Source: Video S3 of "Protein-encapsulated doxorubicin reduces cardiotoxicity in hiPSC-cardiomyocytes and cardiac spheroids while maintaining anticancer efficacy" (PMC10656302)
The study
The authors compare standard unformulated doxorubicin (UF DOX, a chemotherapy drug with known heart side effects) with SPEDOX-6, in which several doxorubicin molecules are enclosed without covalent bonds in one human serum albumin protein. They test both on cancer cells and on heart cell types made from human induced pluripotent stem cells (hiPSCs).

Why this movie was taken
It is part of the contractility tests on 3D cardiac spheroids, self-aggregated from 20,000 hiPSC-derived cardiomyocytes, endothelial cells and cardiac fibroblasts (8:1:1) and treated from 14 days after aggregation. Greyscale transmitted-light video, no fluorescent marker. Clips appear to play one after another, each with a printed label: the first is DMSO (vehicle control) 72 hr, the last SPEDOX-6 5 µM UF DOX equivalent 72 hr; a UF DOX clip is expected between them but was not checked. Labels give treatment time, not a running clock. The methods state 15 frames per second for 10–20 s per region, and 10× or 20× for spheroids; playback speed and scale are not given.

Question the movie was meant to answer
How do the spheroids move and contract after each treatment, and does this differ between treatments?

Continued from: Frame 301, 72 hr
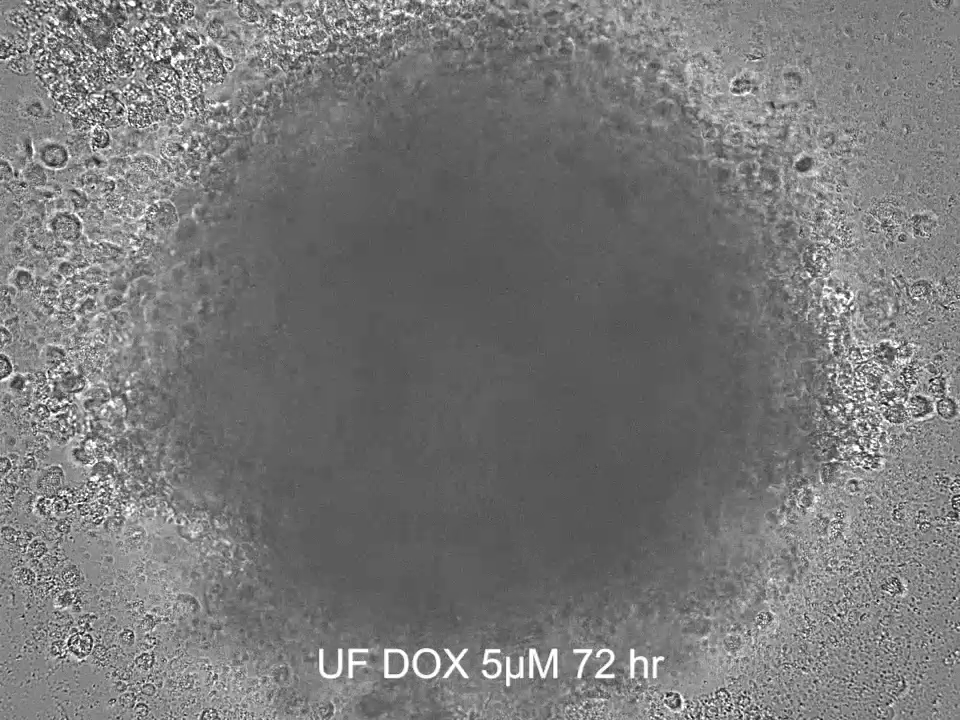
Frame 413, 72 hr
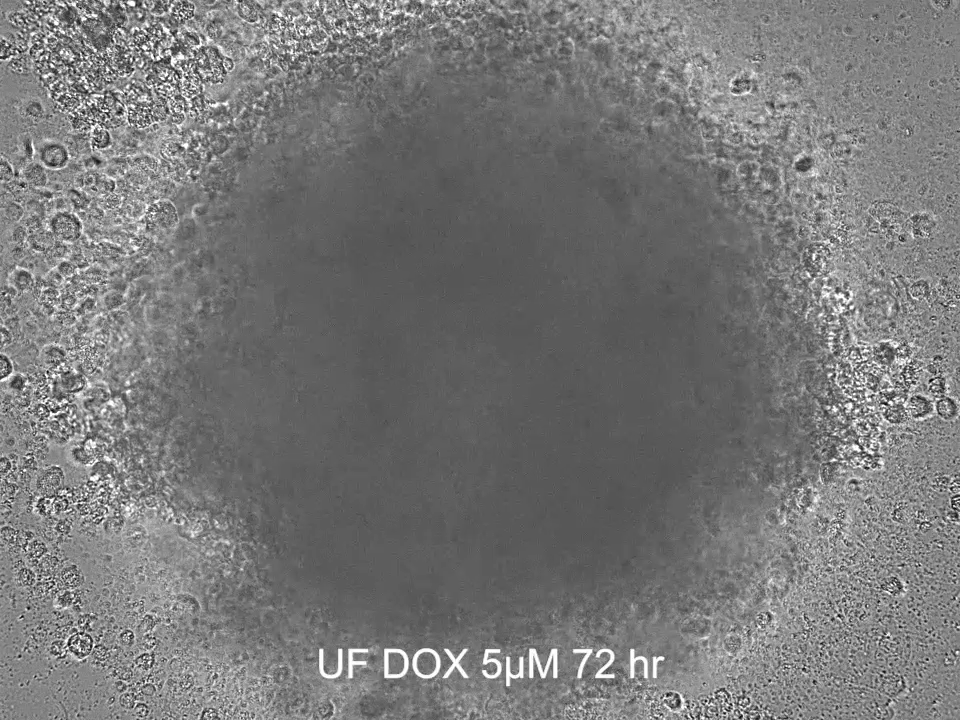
The doxorubicin-treated spheroid has lost any beat the eye can follow, although its rim probably still trembles. Twice in this interval, for about as long as a control contraction, the fringe on opposite flanks shifts outward while the upper rim on one side shifts inward, and then both return. The movement is tiny, less than 0.1% of the spheroid's width where the control moved about 2%, but it has the same pattern both times and fades with distance from the tissue. Opposite sides moving apart rule out stage drift. Faint shading changes in the opaque core are no more than image noise.

The likeliest reading is that a few surviving cardiomyocytes still contract together but too weakly, or through tissue too loosened, to move the mass. Compression can blur the timing of such small shifts, so this is less certain than the control's beats. Lost cardiomyocytes, disturbed calcium cycling, ATP shortage from damaged mitochondria or sarcomere breakdown could each cut the force; the movie cannot separate them.

The fringe and clumps do not visibly break up further, as expected if the damage built up over hours to days of exposure rather than the seconds likely filmed here.

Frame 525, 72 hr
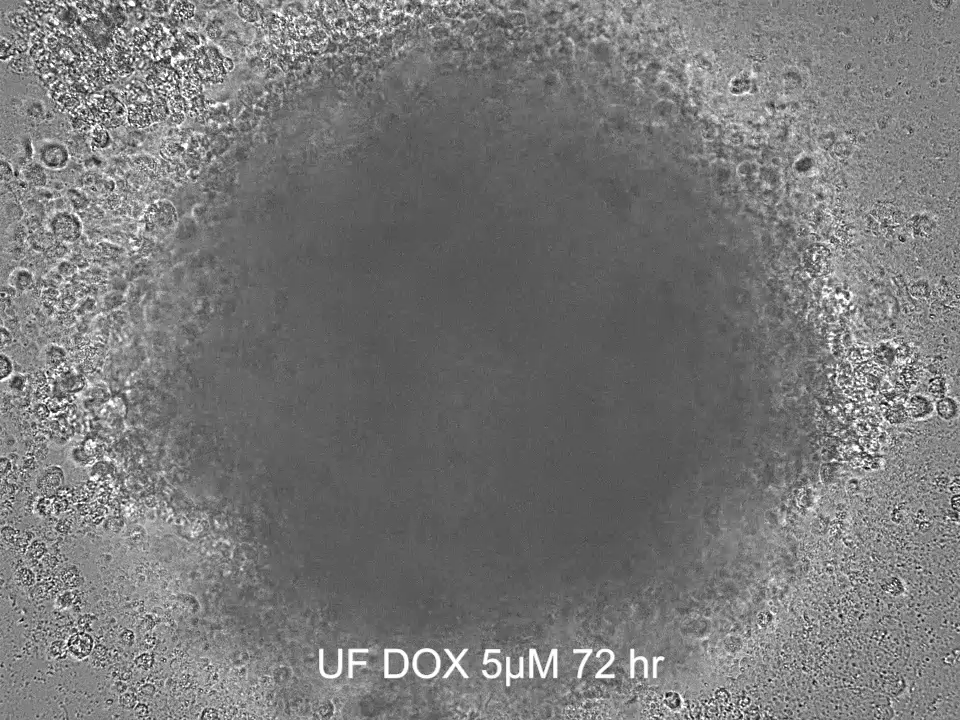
The doxorubicin-treated spheroid stays almost silent mechanically, with one more faint rim movement and no visible contraction. The rounded cells along its loosened flank, the granular clump beside them and the upper margin keep their positions to the eye. Once, for about the length of a control beat, the opposite flanks again shift minutely outward and one part of the upper rim inward, in the same pattern as the two earlier tremors, before settling back.

Three similar events make random noise an unlikely source and favour weak residual contraction from one persisting region. The gap before this one is clearly longer than the gap before it, roughly 90 against 60 movie frames, so any surviving pacemaking looks irregular, although three events are few. The control's beats moved its margins some thirty times further, so useful coordinated shortening has been lost even if excitation has not.

The fringe cells do not twitch individually or out of step, so most are probably dead, unexcitable or unable to generate force, and are carried by what remains beneath them. Motion alone cannot tell how far electrical failure or contractile failure accounts for the weakness.

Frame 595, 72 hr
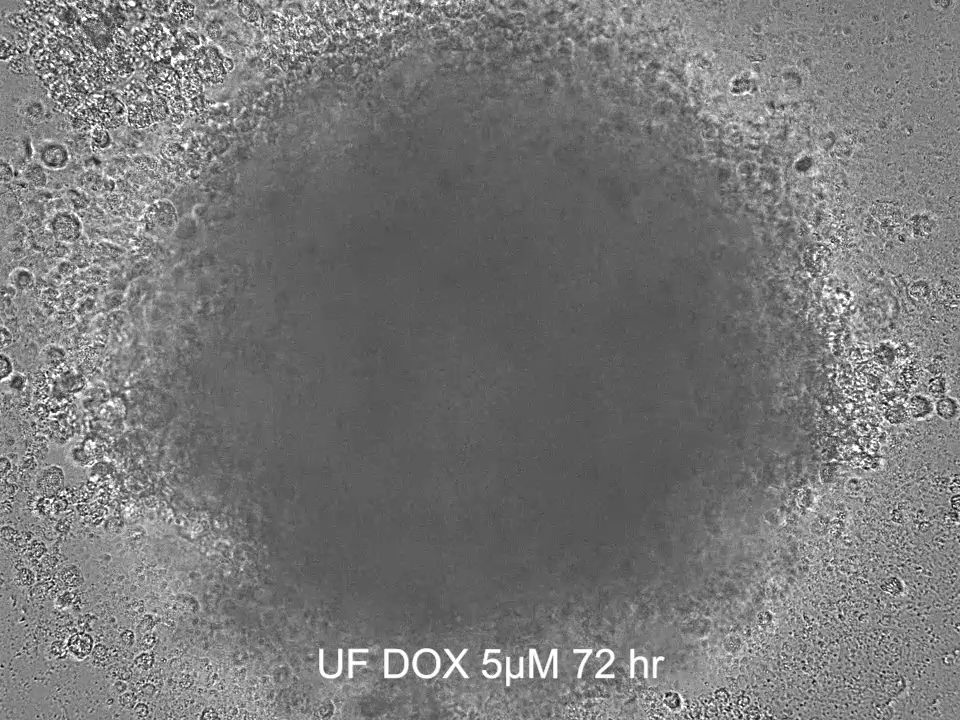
The doxorubicin-treated spheroid shows neither a visible beat nor a clear repeat of the faint tremor in this interval. Its upper edge, the rounded cells on its flank and the granular clump beside them keep their spacing; only one lower flank creeps by a barely detectable amount near the end, in a different pattern from before. Whatever weak rhythm remained has therefore paused, stopped, or fallen below what the rim can reveal.

Stillness alone does not tell us what state the sarcomeres are in. Cardiomyocytes that no longer fire would stay relaxed, whereas cells short of ATP or overloaded with calcium could be locked in contracture, and both would look motionless here. The earlier tremors make it less likely that every cell is in either state. No rim cell visibly blebs or detaches either, so the break-up seen here is probably accumulated damage. This is one spheroid in a short clip, so a very slow or intermittent residual rhythm remains possible.

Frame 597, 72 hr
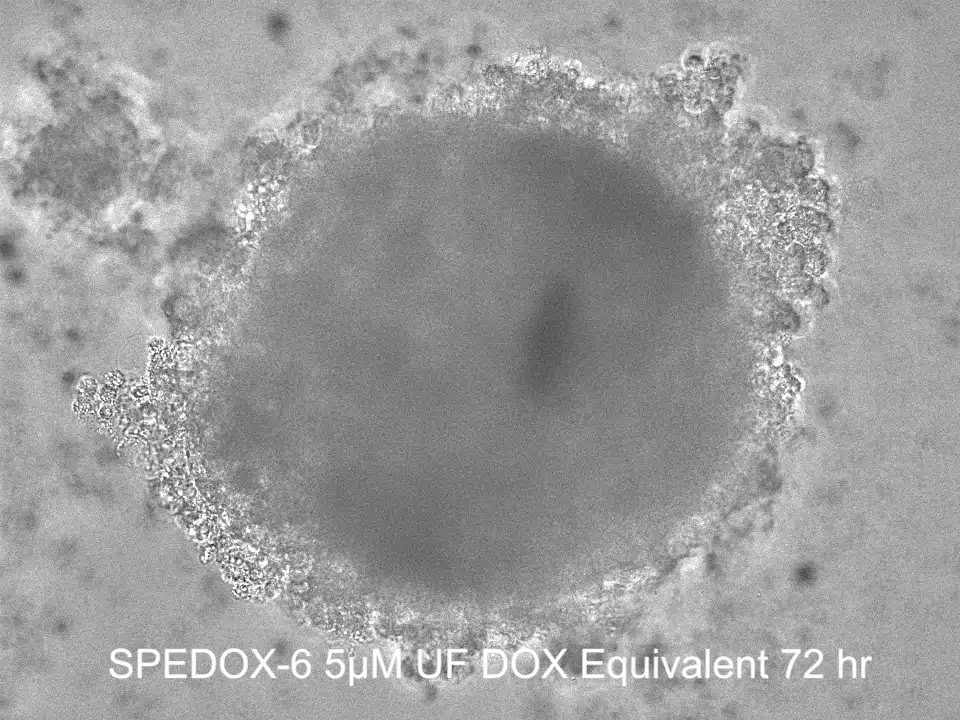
A different spheroid, given SPEDOX-6 at the same doxorubicin dose for 72 hr, keeps a compact mass but has an injured surface. Granular, rounded cells and grape-like clusters cling to its rim, so it lacks the control's smooth boundary. Most of them still form a fairly narrow layer with a definable outer edge, whereas the unformulated-drug spheroid frayed into a broad fringe of scattered cells. Blurred clumps and debris nearby suggest that some cells have been shed.

Free doxorubicin crosses membranes readily, whereas the albumin carrier is thought to be endocytosed, with the drug freed when it dissociates or the albumin is digested (PMC11899045). Slower or different delivery could limit damage to junctions and matrix, but the rim shows that protection is incomplete at best. Differences between spheroids, focus or magnification could also contribute.

The unformulated-drug clip ended with no visible beat, only rare, minute shifts of its rim. Whether this tissue's cardiomyocytes still contract needs later frames: a shared pull on the rim clusters would show it.

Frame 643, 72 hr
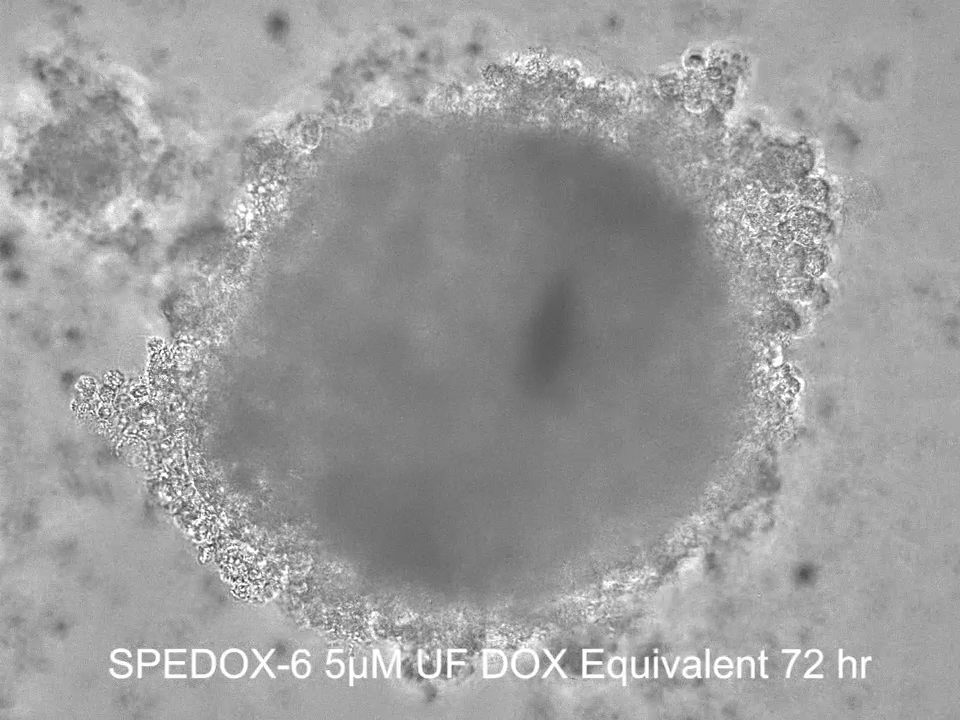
The SPEDOX-6-treated spheroid stays mechanically quiet for most of this interval and begins to contract at the very end. Its rim clusters, opaque core and nearby shed clump hold their positions until the last sampled moment. Then the projecting cell cluster and the rim below it move slightly outward, the cluster at the opposite upper corner also moves outward, and the lower flank on that side draws slightly inward. Several regions shifting at once, some out and one in, after a steady rest fit early shortening in one direction that pushes tissue outward in another, as in the control's beats.

The movement is still small, a few percent of the size of a rounded rim cell, so its full form is not yet seen. The earlier stillness is then probably diastole, since the control also rested for long stretches between beats. The rim cells neither visibly detach nor bleb further here, so their damage probably built up earlier. A larger coordinated displacement followed by recoil would confirm a preserved beat.

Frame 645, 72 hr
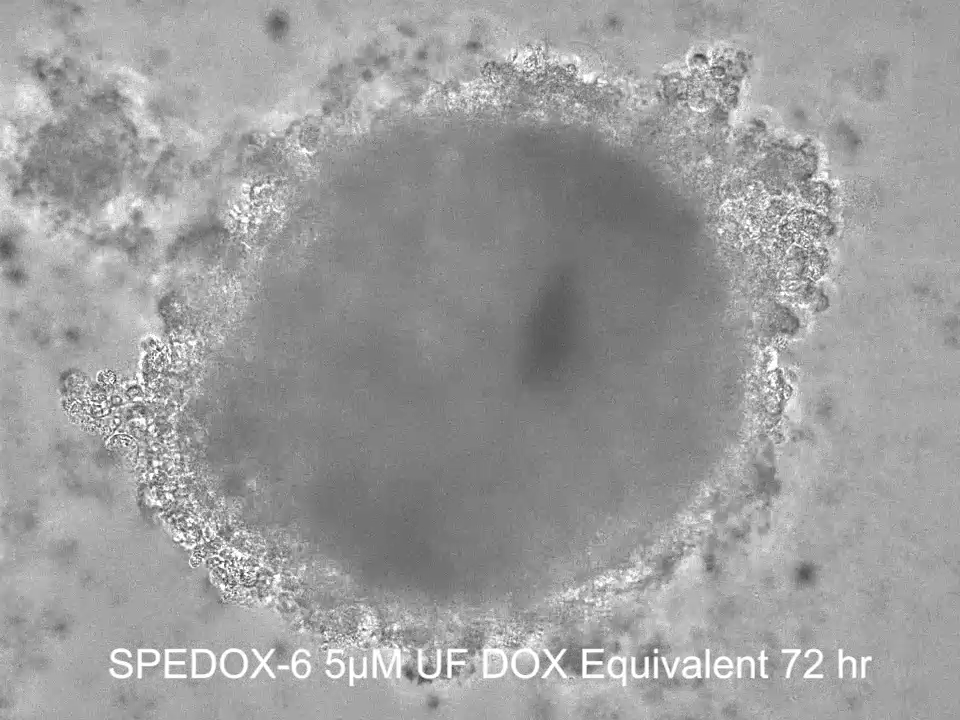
The SPEDOX-6-treated spheroid contracts: the slight shift at the end of the last interval grows into an unmistakable beat. The projecting cell cluster and the rim below it are pushed outward, while the opposite lower flank draws in and the upper rim rises slightly. The cluster at the upper corner swings outward too, by roughly a third as much, and the rim between it and the projecting cluster dips inward. Debris away from the tissue stays put, so the tissue is deforming rather than drifting with the stage.

Enough cardiomyocytes therefore still fire, release calcium and shorten their sarcomeres to shift much of the mass, whereas the unformulated-drug spheroid managed only minute shifts of its rim. The injured rim cells are probably carried passively by the thick interior, which suggests that surface damage and contractile function need not fail together. Albumin enclosure may have limited the free drug reaching the interior, but neither delivery nor calcium is imaged. Recoil and a second beat are still needed to show relaxation and rhythm.

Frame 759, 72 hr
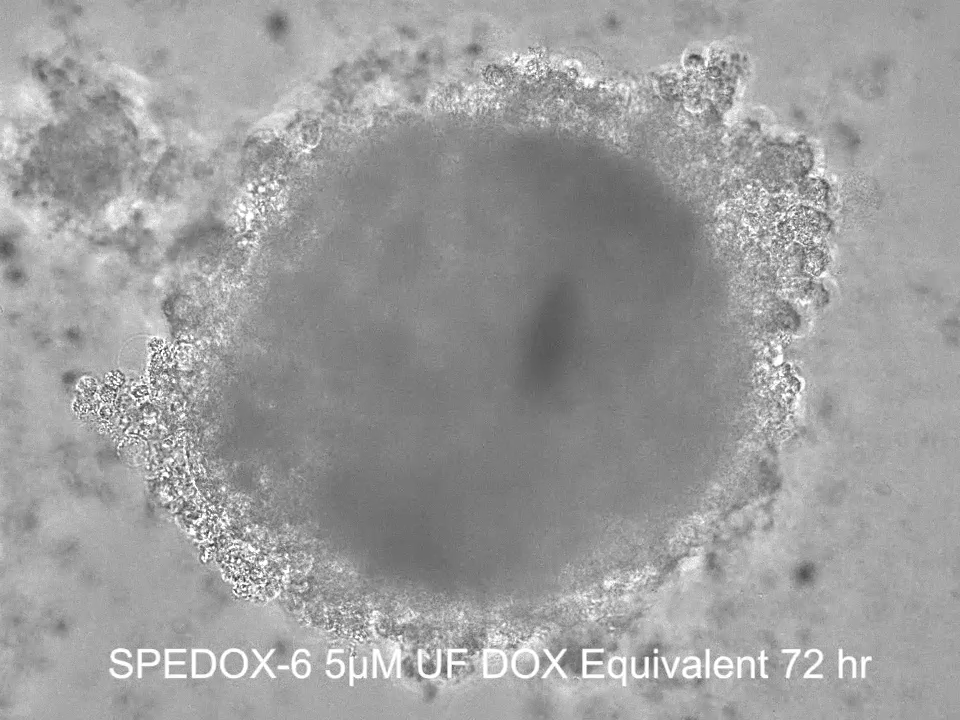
The SPEDOX-6-treated spheroid first deepens and holds its contraction, then relaxes and rests, so its surviving cardiomyocytes can re-lengthen as well as shorten. At the start the rim below the projecting cell cluster is pushed still farther out, to about 2.5% of the spheroid's width, as large as the control's displacements, and stays there for roughly as long as a control beat. It then moves back toward the core with the cluster, while the opposite lower flank extends outward again and the upper rim settles. The shed clump is tugged very slightly and returns. This reversal on opposite sides confirms that the displacement was a beat rather than slow drift.

Most of the return is quick and the remainder creeps. Calcium is probably being cleared well enough for crossbridges to detach, with compressed tissue and matrix adding recoil. Rim cells also change in sharpness, so part of the motion may run along the optical axis.

The rim then stays almost still with no second beat visible, and the time since this beat began already exceeds the control's usual gap between beats if the clips share a playback rate. One full cycle shows preserved contractility, but another beat is needed to show that pacemaking still repeats.

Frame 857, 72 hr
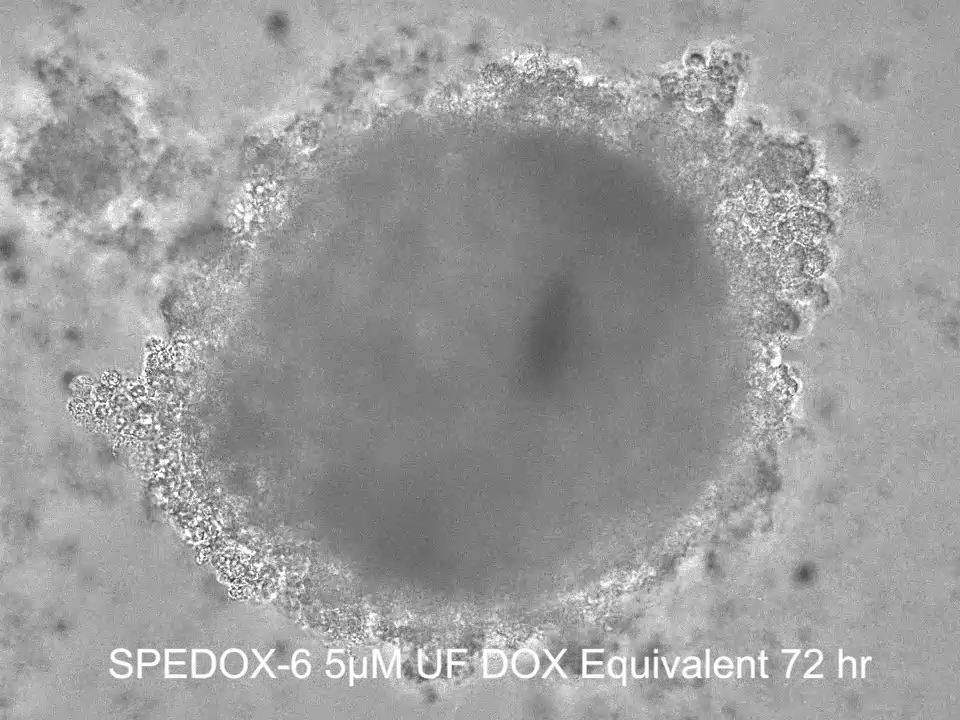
The SPEDOX-6-treated spheroid rests for most of this interval and then begins a second beat, so its pacemaking, not just a single contraction, survives 72 hr of treatment. The rim stays still until the final sampled moment. Then the projecting cell cluster and the flank below it are pushed outward, while the opposite lower flank draws in and the distant debris stays put. This repeats the first beat's pattern, suggesting that the same contractile regions and load paths are engaged again.

Pacemaker-like cells probably depolarised slowly through the pause, then triggered coupled cardiomyocytes to release calcium. The pause is long: the two onsets lie about 213 movie frames apart, against 80 to 95 in the control, so if the clips share a playback rate this spheroid beats roughly two and a half times more slowly. Doxorubicin reaching pacemaker-like cells could slow their depolarisation, or impulses could be failing to spread, but spheroids also differ in rate without any drug. The unformulated-drug spheroid never visibly beat over a clip of the same length. One interval cannot establish regularity, and the relaxation of this beat is not yet seen.

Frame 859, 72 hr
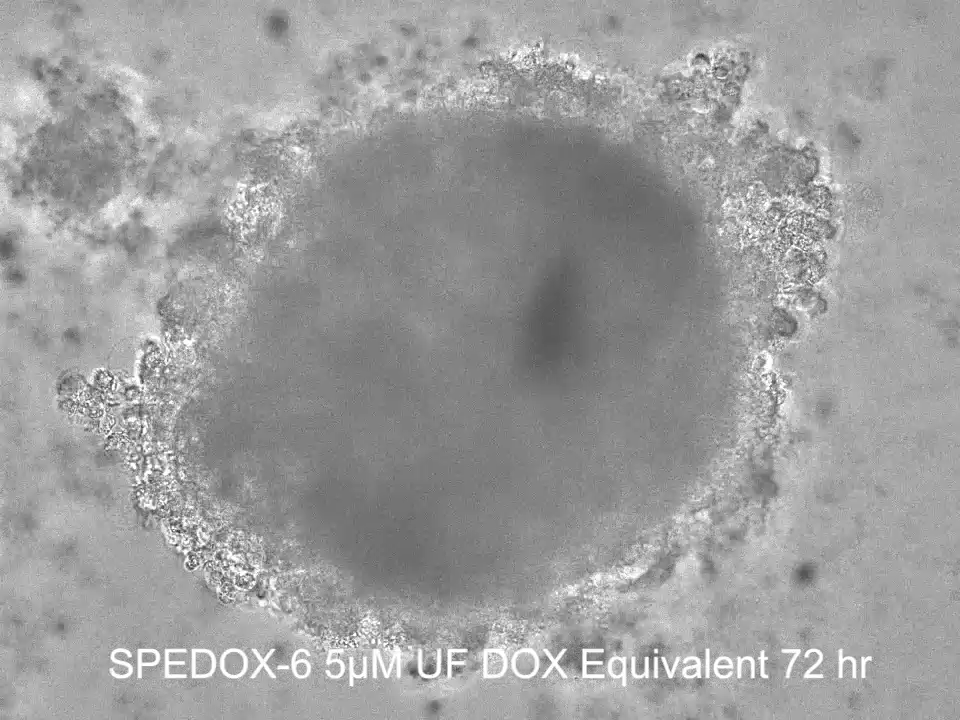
The SPEDOX-6-treated spheroid goes on to a clear second contraction, which reaches the full size of its first almost at once. The projecting cell cluster and the rim below it are pushed further outward, by roughly half the width of one of their rounded cells. The opposite flank draws inward and its lower edge forms a sharper fold, while the shed clump and debris stay nearly put.

Cardiomyocytes on that flank probably shorten strongly and displace the nearly incompressible mass toward the cluster, as in the first beat. Some tilt or sliding of the whole spheroid may contribute, since rim cells also change sharpness. The injured clusters move with the core without tearing off, so they remain mechanically attached.

Repeated excitation and calcium-driven force therefore persist despite rim damage, whereas the unformulated-drug spheroid showed only minute shifts of its rim. Undiminished size after so long a pause suggests that the drug has touched the rhythm of this tissue more than its shortening. Relaxation of this second beat is not shown, and one spheroid per treatment cannot establish how general the difference is.

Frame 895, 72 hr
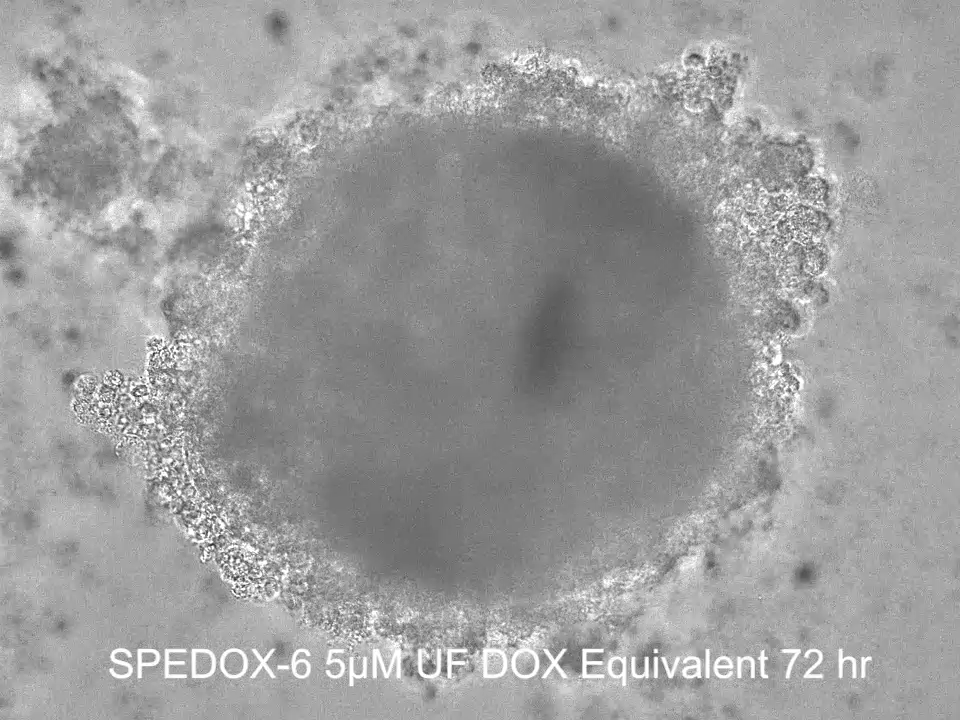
The SPEDOX-6-treated spheroid holds its second contraction and then relaxes, all but completing a second full beat by the end of the clip. For the first part of the interval the projecting cell cluster and the flank below it stay pushed outward with only slight creep. They then move back toward the core fairly quickly and settle more slowly, while the opposite lower flank extends outward, its sharp fold softens and the upper rim drops slightly. The shed clump stays nearly put.

A hold followed by faster return resembles the control's beats, and it lasts about as long as theirs. It suggests that surviving cardiomyocytes still sustain their calcium signal, probably through a long action-potential plateau, and then clear it well enough for crossbridges to detach, with elastic recoil finishing the return. Rim cells again change sharpness, so tilt or motion along the optical axis contributes.

Two contractions and two recoveries show that excitation, force and relaxation all persist beneath an injured rim, unlike the nearly motionless unformulated-drug spheroid. The number of beats is too small to judge regularity, and the displacement does not measure force.

